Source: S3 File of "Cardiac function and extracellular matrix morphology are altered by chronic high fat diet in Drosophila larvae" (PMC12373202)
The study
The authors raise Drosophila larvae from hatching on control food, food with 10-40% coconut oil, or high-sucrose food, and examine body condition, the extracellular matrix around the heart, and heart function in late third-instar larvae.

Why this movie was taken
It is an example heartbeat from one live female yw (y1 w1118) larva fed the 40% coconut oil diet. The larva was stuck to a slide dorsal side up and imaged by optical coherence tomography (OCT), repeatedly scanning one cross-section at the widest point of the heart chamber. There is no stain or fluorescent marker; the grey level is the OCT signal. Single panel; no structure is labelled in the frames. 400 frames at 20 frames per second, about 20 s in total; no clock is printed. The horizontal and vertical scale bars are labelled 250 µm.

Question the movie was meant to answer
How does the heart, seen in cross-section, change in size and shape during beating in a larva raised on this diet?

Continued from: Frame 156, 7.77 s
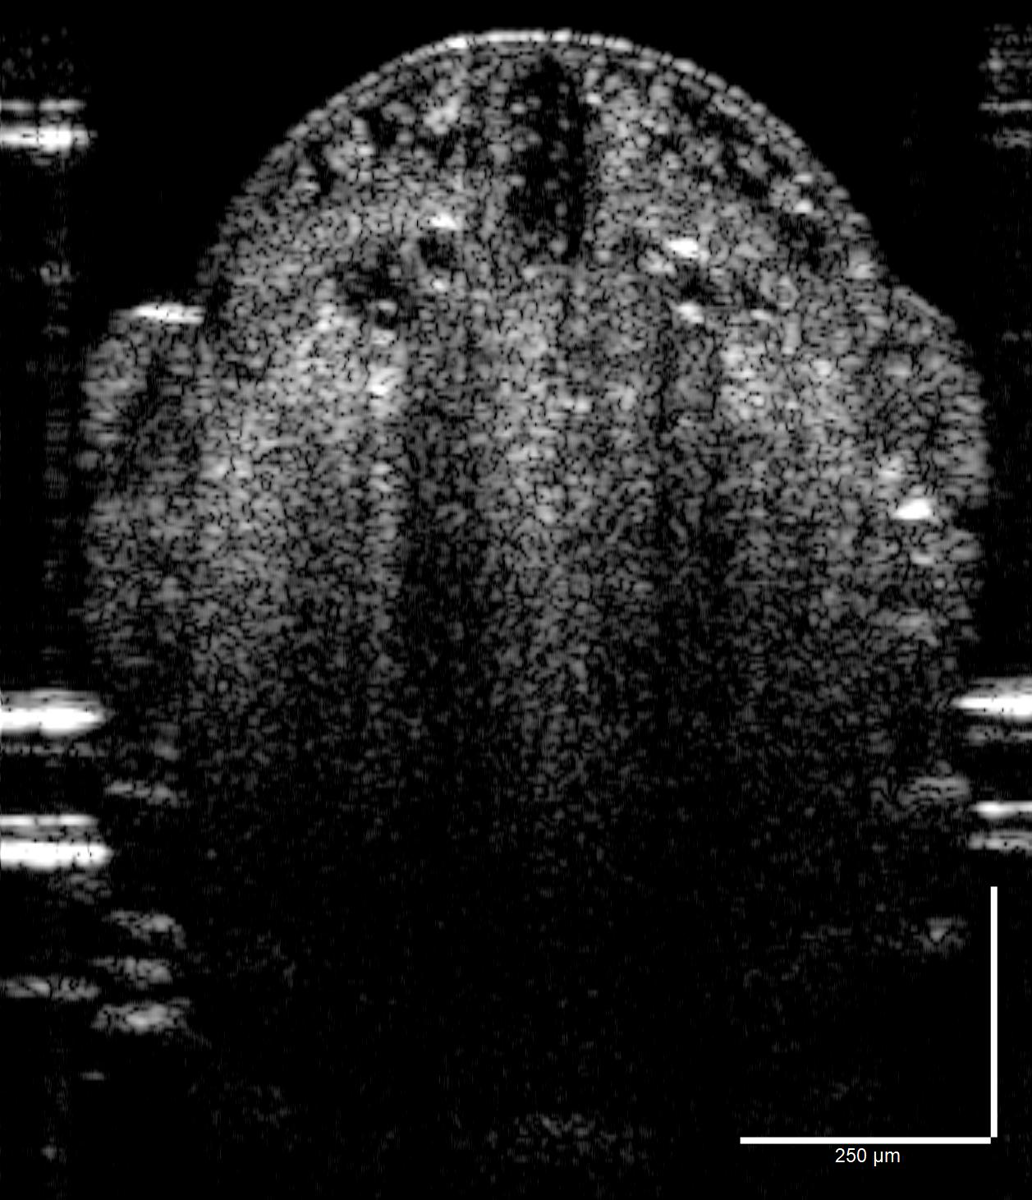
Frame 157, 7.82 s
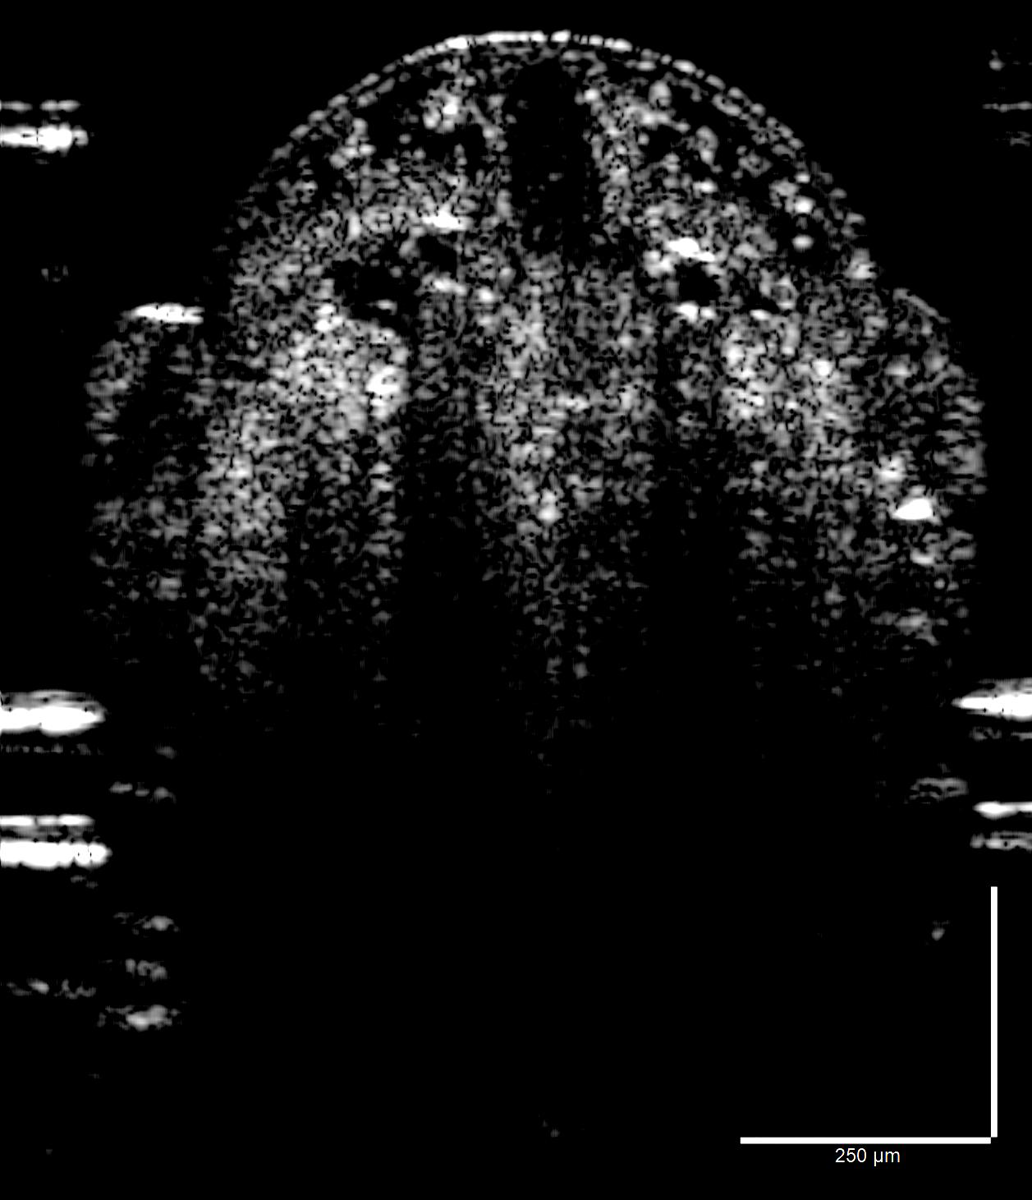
The heart is probably still contracting. Its lumen stays open, but its side borders have drawn in by roughly 10 µm since 7.77 s and its floor has risen by about the same, beneath a still cuticle and unmoved tracheae. This carries on the narrowing that began after the wide phase at 7.67 s, as expected about halfway through shortening in a beat of about 0.4 s. The cardiomyocytes are therefore probably still building tension, and end-systole has not clearly been reached.

The lumen looks darker and emptier, but weak scatter also fades across deep tissue and in reflections outside the larva. This is a whole-frame contrast change, so it does not show hemolymph filling or hemocytes leaving, and it makes the borders of a narrowing lumen look wider than they are. The scatter seen inside the lumen at 7.77 s cannot be followed into this frame for the same reason. The beat's timing is best judged from border movement compared at similar contrast.

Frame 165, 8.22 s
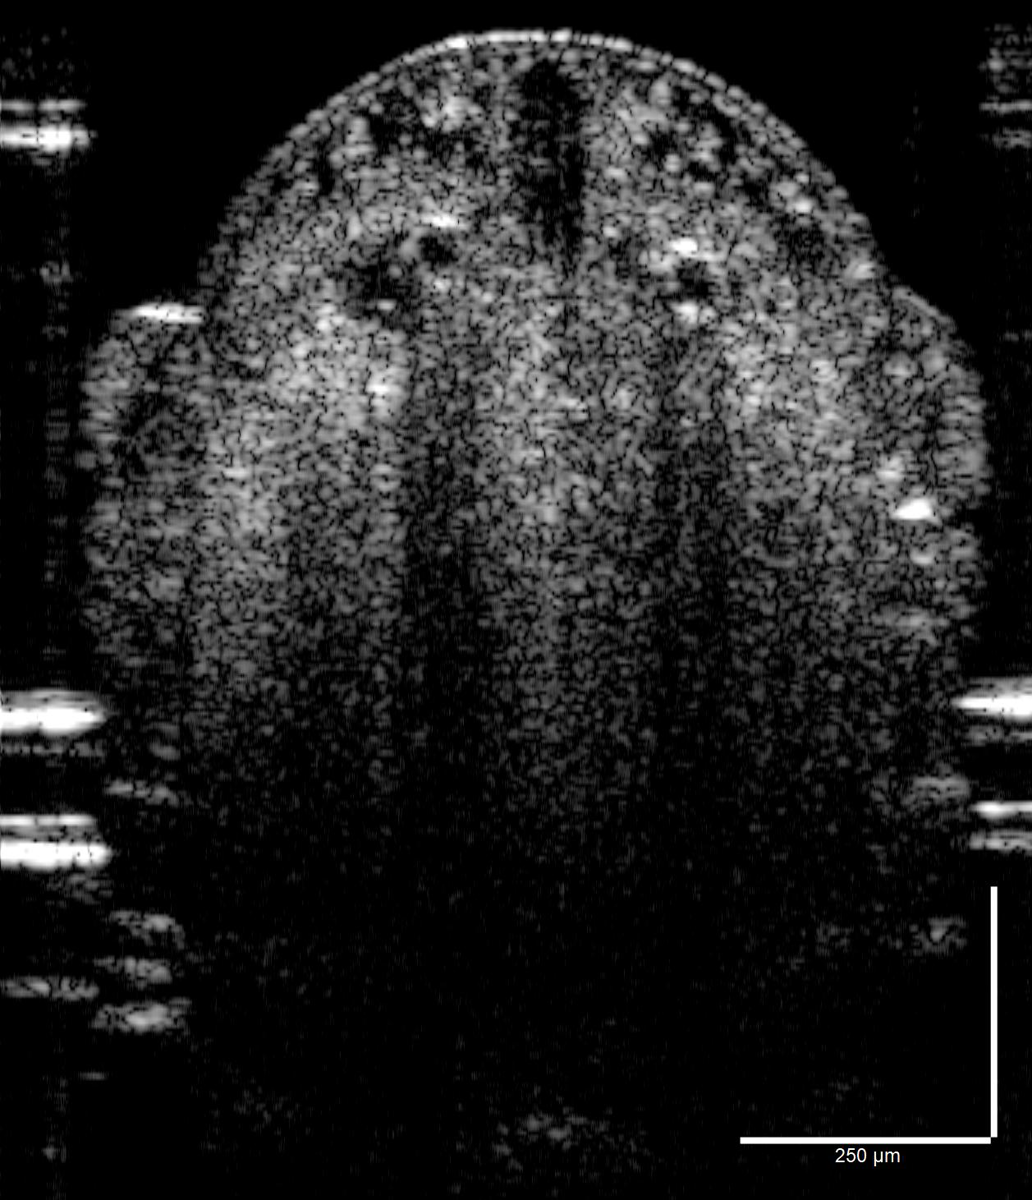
The heart finishes one contraction, opens, and then contracts again, its side walls drawing in more than its floor rises. The lumen is narrowest around 7.87-7.92 s, broad at 8.02-8.12 s, and narrower at 8.17-8.22 s, while the cuticle and tracheal trunks stay nearly fixed. Contrast jumps during this opening blur single-frame sizes, but the last two frames are alike in contrast, and the lumen still loses about 20 µm of width between them, so the new contraction is real.

By 8.22 s the deep part tapers to a slim, off-centre cleft at nearly its earlier depth. Cardiomyocyte shortening probably draws the side walls together unevenly, although an unresolved wall or shadow could also shape that cleft.

The fullest phases near 7.67 and 8.07 s are about 0.4 s apart, so the pace is unchanged. The chamber remains open, and a further narrowing after 8.22 s is possible.

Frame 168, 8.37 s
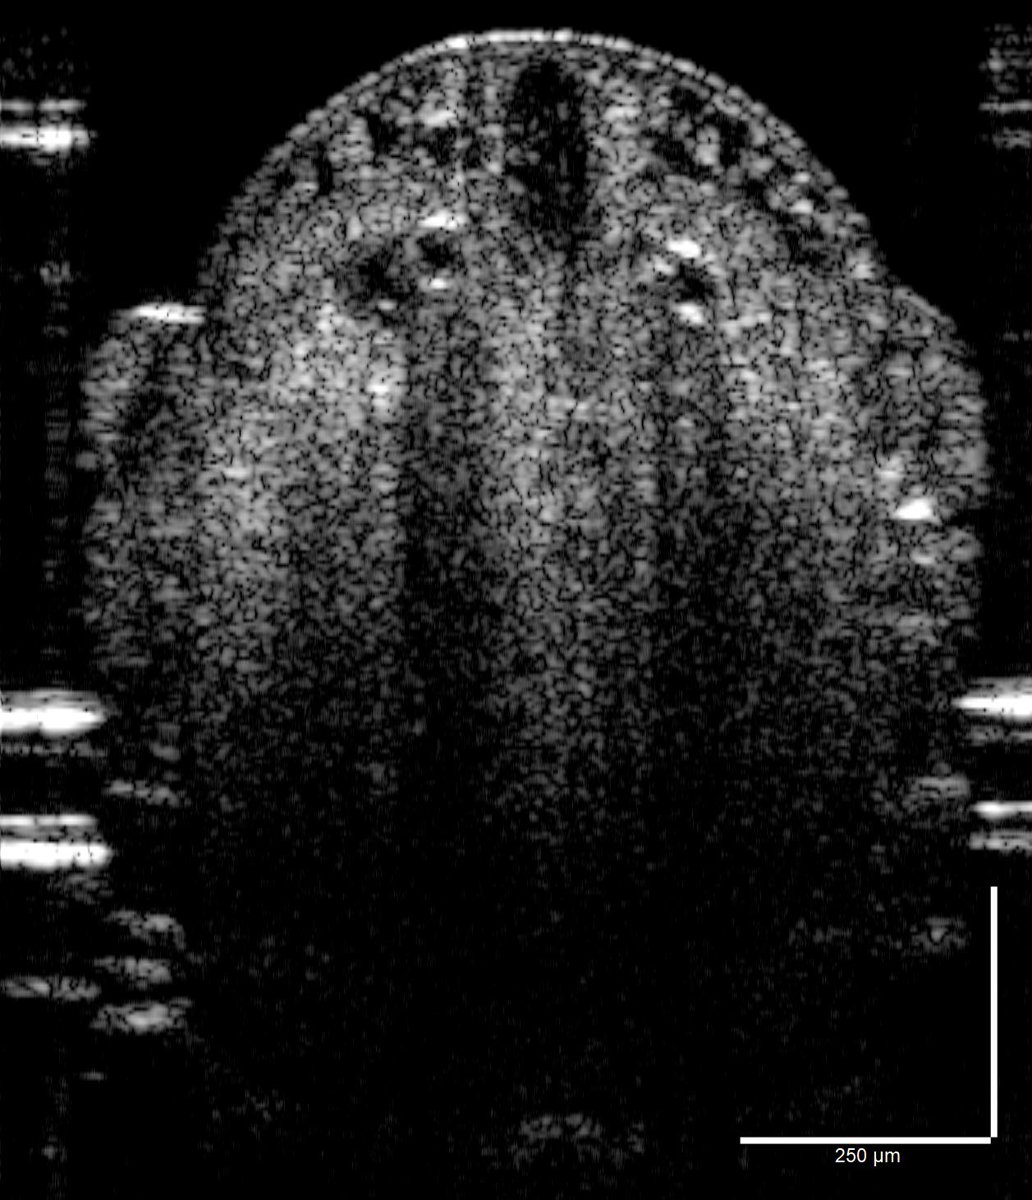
The heart finishes this contraction and starts to reopen. Between 8.22 and 8.27 s the slim cleft beneath the lumen disappears and the floor becomes blunter and about 10-20 µm shallower, while the side walls stay close together. The side walls then move apart through 8.32 and 8.37 s, by at least 10 µm and mostly in the second step, against a still cuticle. The shallowest phase comes just before widening, so the floor probably reaches its limit late in systole, before relaxing cardiomyocytes let the matrix and alary muscles pull the walls outward and hemolymph enter.

This narrowest phase follows the one near 7.9 s by about 0.4 s, so the pace holds, though the chamber may not yet be fully open.

One trachea regains its lower reflection, matching its upper one. The pair lies about 60 µm apart and the tissue beneath is as deeply shadowed as under the opposite trunk, so this is probably the air-filled dorsal trunk itself in section, not a branch or fluid gap. Its returning lower reflection may reflect tissue tugged by the heart or by body-wall muscle.

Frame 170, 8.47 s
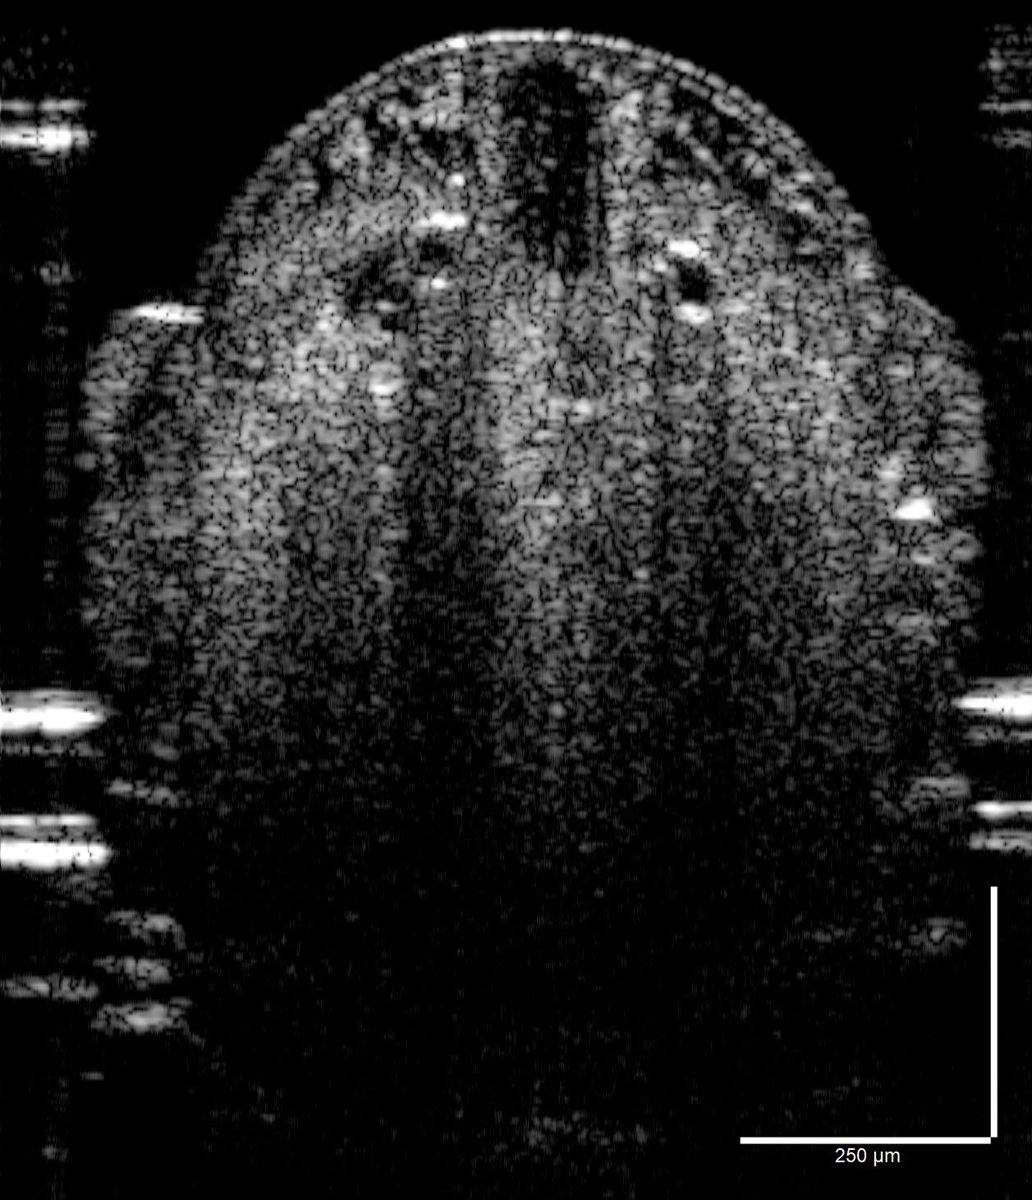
The heart is still relaxing and probably filling. Its lumen deepens by roughly 10 µm and its side borders spread by up to another 10 µm, mostly by 8.42 s, with little change from there to 8.47 s, against a still cuticle. The floor descends just after the side walls began parting. Probably the cardiomyocytes lose tension progressively while the alary muscles and matrix draw out the sides and the deep wall; hemolymph entry itself is not visible. The slowing suggests that the walls are close to their diastolic limit.

This opening has lasted 0.15-0.2 s, longer than the 0.1 s seen near 7.6 s. Full opening comes about 0.4 s after the last one near 8.07 s, so the beat interval is unchanged even though opening speed varies.

One trachea shows a darker, rounder lumen, and a small reflection appears above the other, while their main walls barely move, perhaps through slight tissue sliding across the scan plane. The next narrowing must confirm peak diastole.

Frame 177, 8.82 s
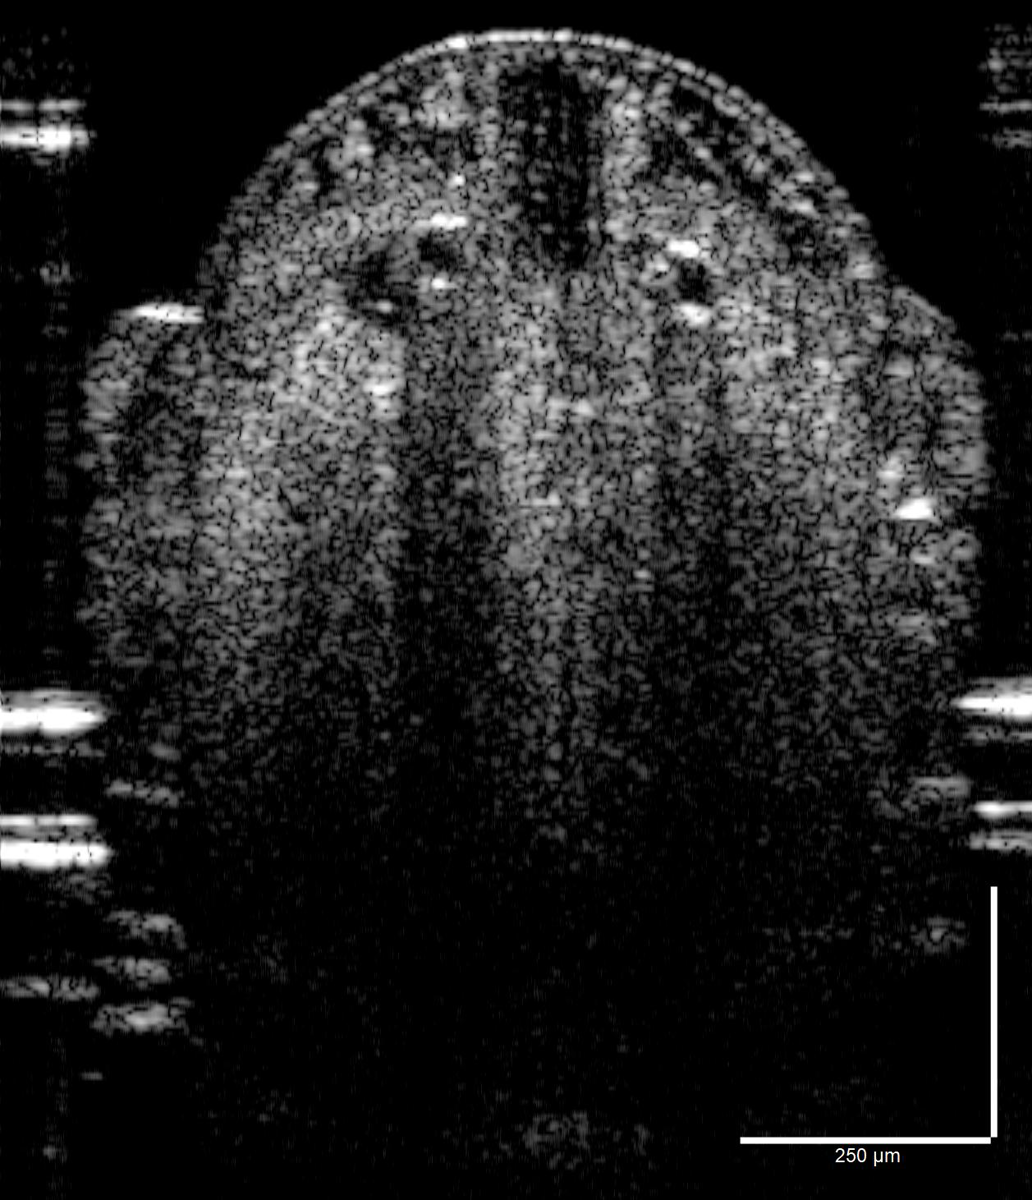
The heart contracts and then refills, so 8.42-8.52 s was close to peak diastole. Its side walls draw in by 8.57 s, and by 8.62-8.67 s the lumen is about 20-30 µm narrower and its floor about 10-15 µm shallower. The chamber is still narrow at 8.72 s but by 8.82 s has regained about its 8.47 s width and depth. The very dark lumen at 8.77 s reflects a whole-frame contrast jump, so it cannot time the opening. End-systolic phases near 8.27 and 8.67 s are about 0.4 s apart, as in the beats before.

The cardiomyocytes again appear to shorten only partway before the matrix and alary muscles probably pull the walls back.

One dorsal trachea loses its lower reflection around 8.57-8.67 s and regains it as the heart relaxes, much as near 8.3 s. That favours tugging by the heart over independent body-wall movement.

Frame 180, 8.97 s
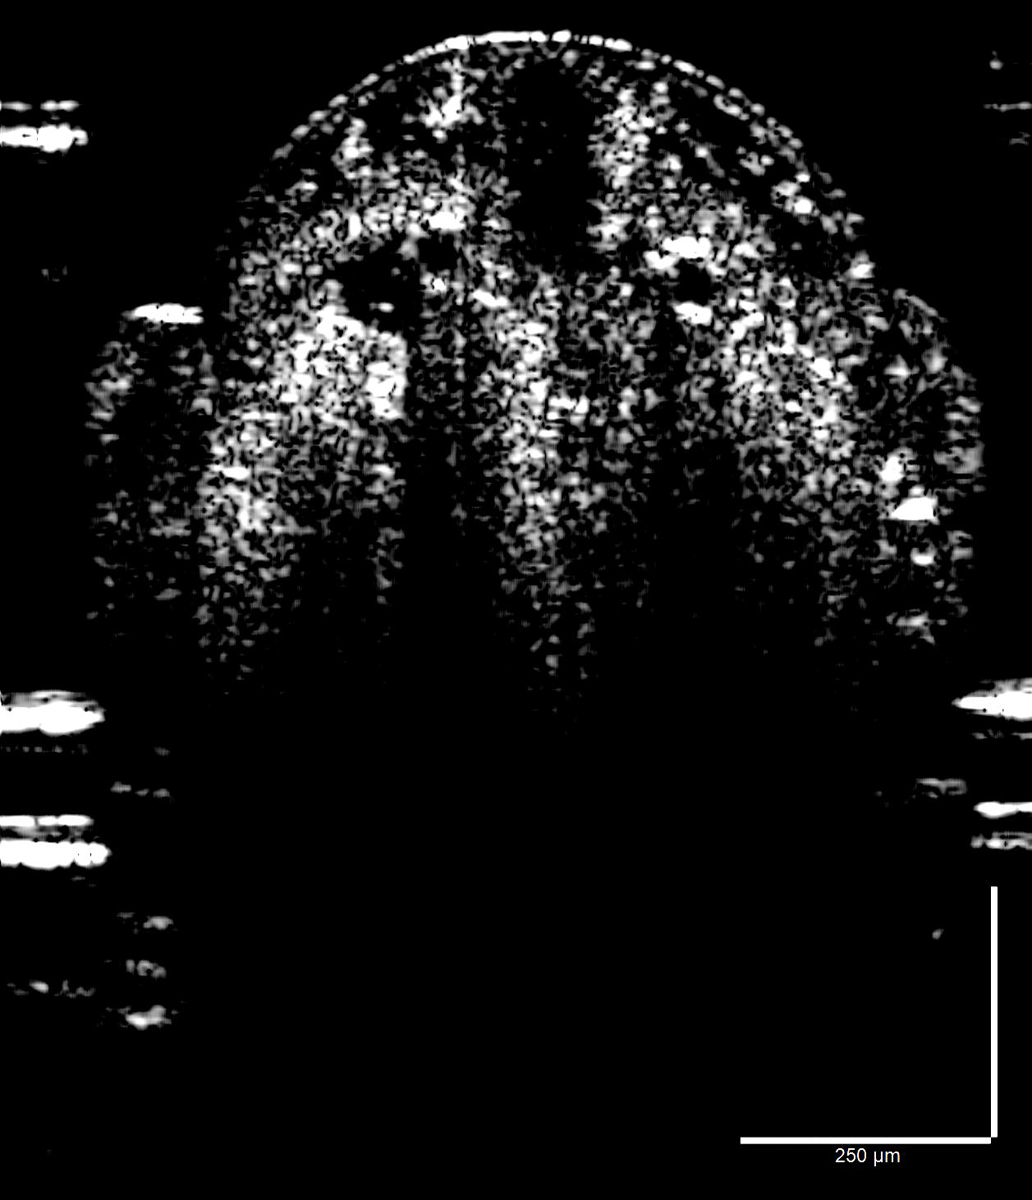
The heart finishes refilling and begins its next contraction. The lumen is at its fullest from about 8.82 to 8.92 s, then is 10-15 µm narrower at 8.97 s beneath a still cuticle. Fullest opening therefore falls about 0.4 s after the peak near 8.42-8.52 s, which keeps the rhythm steady.

By 8.97 s the side borders have drawn in, but the floor has hardly risen. As in the beat after 8.02 s, the cardiomyocytes probably shorten so that the side walls approach first, with the floor reaching its shallowest point later. The lumen is still wide open, so this is only early systole.

The same dorsal trachea shows its lower reflection while the heart is full, then weakens and shrinks at 8.97 s despite higher contrast. This third recurrence strengthens the idea that the beating heart tugs its neighbours, probably through connecting matrix or adjoining tissue.

